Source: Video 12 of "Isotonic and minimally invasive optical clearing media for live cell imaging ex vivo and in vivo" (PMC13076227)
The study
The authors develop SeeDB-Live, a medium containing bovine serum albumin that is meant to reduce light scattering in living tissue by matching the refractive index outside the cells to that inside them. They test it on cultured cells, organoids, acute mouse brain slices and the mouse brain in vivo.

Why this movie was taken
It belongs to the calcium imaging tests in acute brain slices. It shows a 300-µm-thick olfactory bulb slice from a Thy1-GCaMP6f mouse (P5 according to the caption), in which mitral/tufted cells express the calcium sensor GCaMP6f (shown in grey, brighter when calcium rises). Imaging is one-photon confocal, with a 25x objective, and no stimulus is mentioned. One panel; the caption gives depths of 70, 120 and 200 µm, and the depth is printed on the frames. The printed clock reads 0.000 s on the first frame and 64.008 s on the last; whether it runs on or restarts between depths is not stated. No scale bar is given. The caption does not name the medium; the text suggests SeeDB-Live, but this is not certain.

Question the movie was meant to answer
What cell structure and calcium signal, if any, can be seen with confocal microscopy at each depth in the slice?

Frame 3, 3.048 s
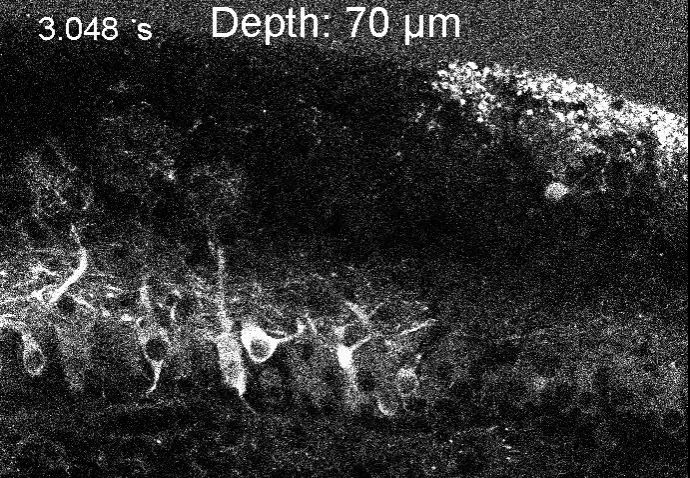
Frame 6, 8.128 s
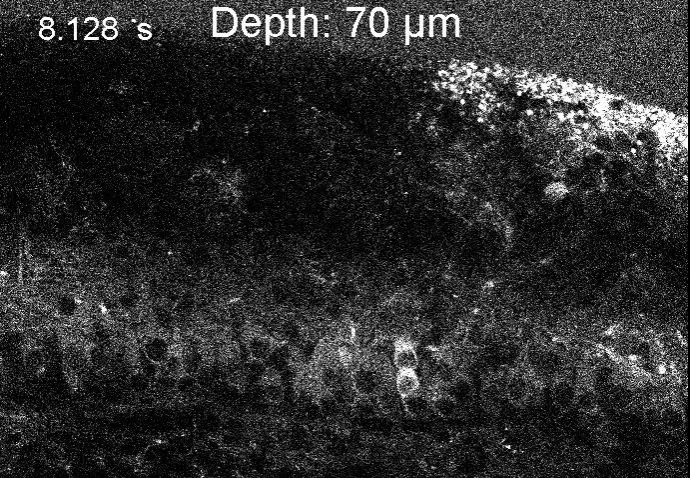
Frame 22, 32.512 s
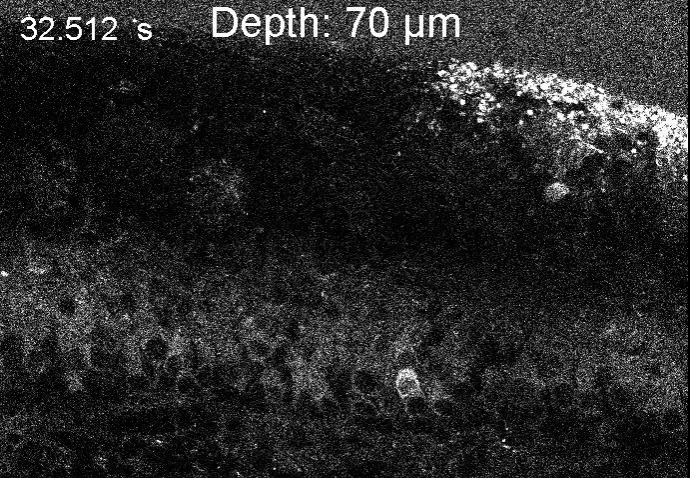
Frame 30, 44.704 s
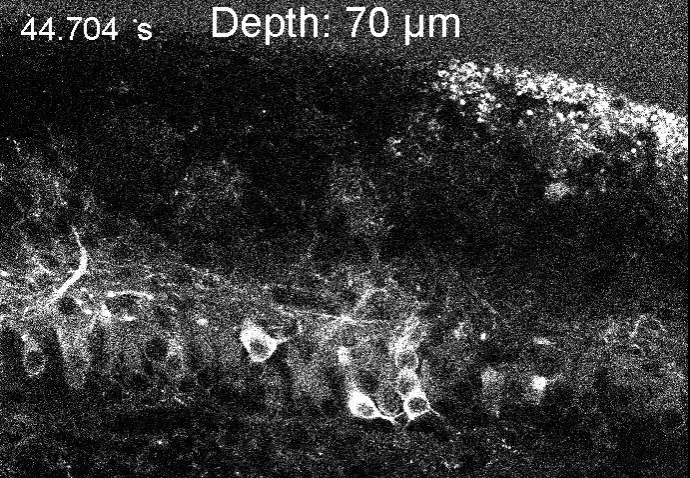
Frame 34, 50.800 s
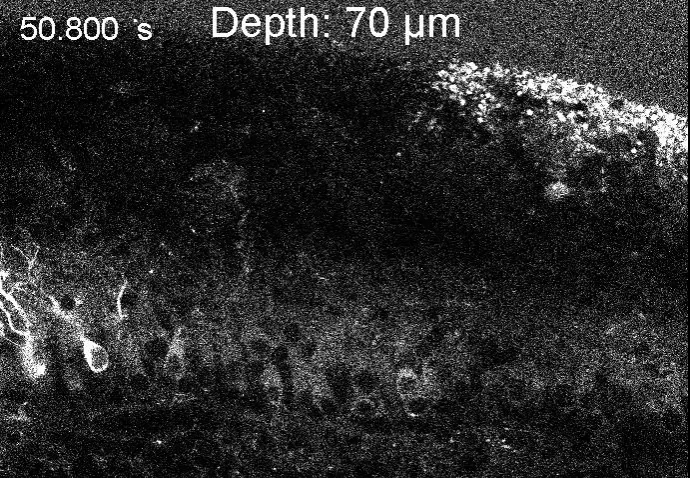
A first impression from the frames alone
The order of recruitment along the row appears to reverse between successive episodes, in both planes. Seen: at 70 µm the first episode is strongest at the end opposite the granular rim at 3.048 s, mid-row at 5.080 s, and in dendrites beneath the rim at 8.128 s. The second starts beneath the rim at 38.608 s, is strong mid-row by 44.704 s, and ends at the opposite end at 50.800 s. The group that closed the first episode is roughly the one that opens the second. At 120 µm the first episode leaves its last bright cells at one end (17.272 s), while the second runs from that end and mid-row dendrites (56.896 s) to the other end (62.992 s). Inference: the tissue that fired first could be refractory longest, or excitable sites could take turns, so direction would not be fixed by a single pacemaker. Overlapping groups, dendrites active at both ends around 39-42 s and a scattered start at 120 µm mean this is a drift of the activity centre, not a clean wave. Two episodes per plane could do this by chance.

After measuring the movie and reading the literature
Neonatal bulb activity drifts, but recruitment does not reverse
In one newborn mouse smell-centre slice, the middle of each 10-15 second burst of nerve-cell activity drifts along the cell row in the opposite direction to the burst before (2 of 2 pairs), but across the whole row the cells are not recruited in reverse order, and two pairs could oppose each other by chance one time in four.

What counts against the claim comes first. If recruitment reversed between episodes, pairs of sites should swap order. Over the whole row they do not: 897 pairs keep and 868 swap order at 70 µm (80 sites), 567 and 565 at 120 µm (65 sites), so order reverses in 0 of 2 planes. Coarser picking agrees. Direction over many episodes could not be tested: there are two per plane, in one slice, and none of the three other bulb movies could score it.

What is seen is a drift of the activity centre. In newborn bulb, mitral cells fire in slow collective episodes without odour. At 70 µm the centre moves from 125 to 489 px in the first and from 579 to 43 px in the second; at 120 µm from 382 to 131 px, then 197 to 604 px. The sign is opposite in 2 of 2 pairs, which chance gives one time in four. Block permutation gives p of 0.004-0.04 with peak-normalised columns; one episode fails on raw signal (p = 0.11). Fixed anatomy and flat baselines argue against artefact.

The two leftward drifts are not clean onset sweeps. They show no significant drift up to the episode peak, and onset against position is -0.20 and -0.44 with a circular-shift p of 0.57 for the latter. One starts at the right edge and then at the left and middle; the other starts mid-row. Cells staying on longer contribute.

Local order is mixed. In the left two thirds at 70 µm it is kept: 657 of 808 pairs, robust to picking, and frames 2-4 match frames 28-30 in forward order. It is reversed in the right third at 70 µm (85 of 121) and in the left two thirds at 120 µm (319 of 471), with P of 0.016-0.048 uncorrected. These local reversals favour the first reader and stop me from calling order random.

The refractory mechanism is untested. It also fits poorly, because the last group to fire would recover last, yet it opens the next episode (inference).

The paper does not analyse order or position. Figs 3 and Extended Data 2, 5 and 6 give traces, amplitudes, frequencies or other tissue; peer review and reporting summary add nothing. The nearest opened paper, PMC11873734, already describes travelling waves at P1-2 and patchwork from P3, also ex vivo. Retinal waves likewise start in random places with no directional bias (PMC2098868). I could not read Fujimoto et al. 2023.

I judge this a known kind of activity with variable starting places. Tens of episodes per slice at one frame per second or faster would settle it. Methods and caption disagree on age.

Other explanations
1. True alternation through local refractoriness (about 7%). For: opposed drift 2 of 2; local reversals at both depths. Against: whole-row order reversed in 0 of 2 planes; forward order in 657 of 808 scored pairs in the left two thirds at 70 µm; under simple refractoriness the last group to fire should recover last, yet it fires first (inference). Needs many episodes; untested.
2. Fixed local order inside a group, with the groups entered from a different starting point each time (about 15%). Starting sequences L-M-R, R-L-M; M-R-L, L-M-R. For: forward order at 70 µm left two thirds survives both picking scales. Against: at 120 µm the middle and right thirds are forward only at fine picking (6 v 6 and 8 v 8 when coarser), the right third at 70 µm is reversed, and a shared cyclic sense in four sequences has chance about 1/8; noticed after looking.
3. Start site outside the plane or field, so direction only shows where a three-dimensional event enters the section. Compatible with the main reading; cannot be separated here.
4. Focus drift, scaling, saturation or splicing (about 3%). Against: fixed anatomy, flat baseline, single cells brighten, result survives peak normalisation. Dropped frames reduce precision only.
5. Slice or medium effect such as spreading depolarisation (about 2%). For: the paper saw one putative case at high sodium. Against: recovery in about 10 s and the cells fire again.

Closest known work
Nearest: PMC11873734 (opened, keyword passages; Imai 2025 review of Fujimoto et al. 2023). Same: spontaneous mitral activity in newborn mouse bulb, travelling waves at P1-2, glomerulus patchwork from P3, also ex vivo. Left as new: only the description of variable starting place and opposed drift in 4 episodes of one slice; the passages read do not mention direction between episodes. Fujimoto et al. 2023 was not found in the searchable set, so it is unread and may contain it.
PMC2098868 (opened): retinal wave model; random start sites, no directional bias, activity-dependent refractoriness. Differs: retina, model.
PMC4256014 (abstract only): shifting refractory mosaic in retinal waves.
PMC7244196 (abstract only): slow synchronous ensembles of accessory bulb mitral cells.

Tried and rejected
Column Spearman p-values (to 1e-12) rejected because neighbouring columns are correlated; replaced by circular-shift and block permutations. First block-permutation script crashed (31), rerun (36). Frame-based order score: forward in the left two thirds at 70 µm (P = 0.011), not significant for the whole row in either plane or for the left two thirds at 120 µm; right two thirds at 120 µm leans reversed (P = 0.065). Forward order in the middle and right thirds at 120 µm dropped because it vanished with coarser picking. V10 tried as a larger sample; undersampled.

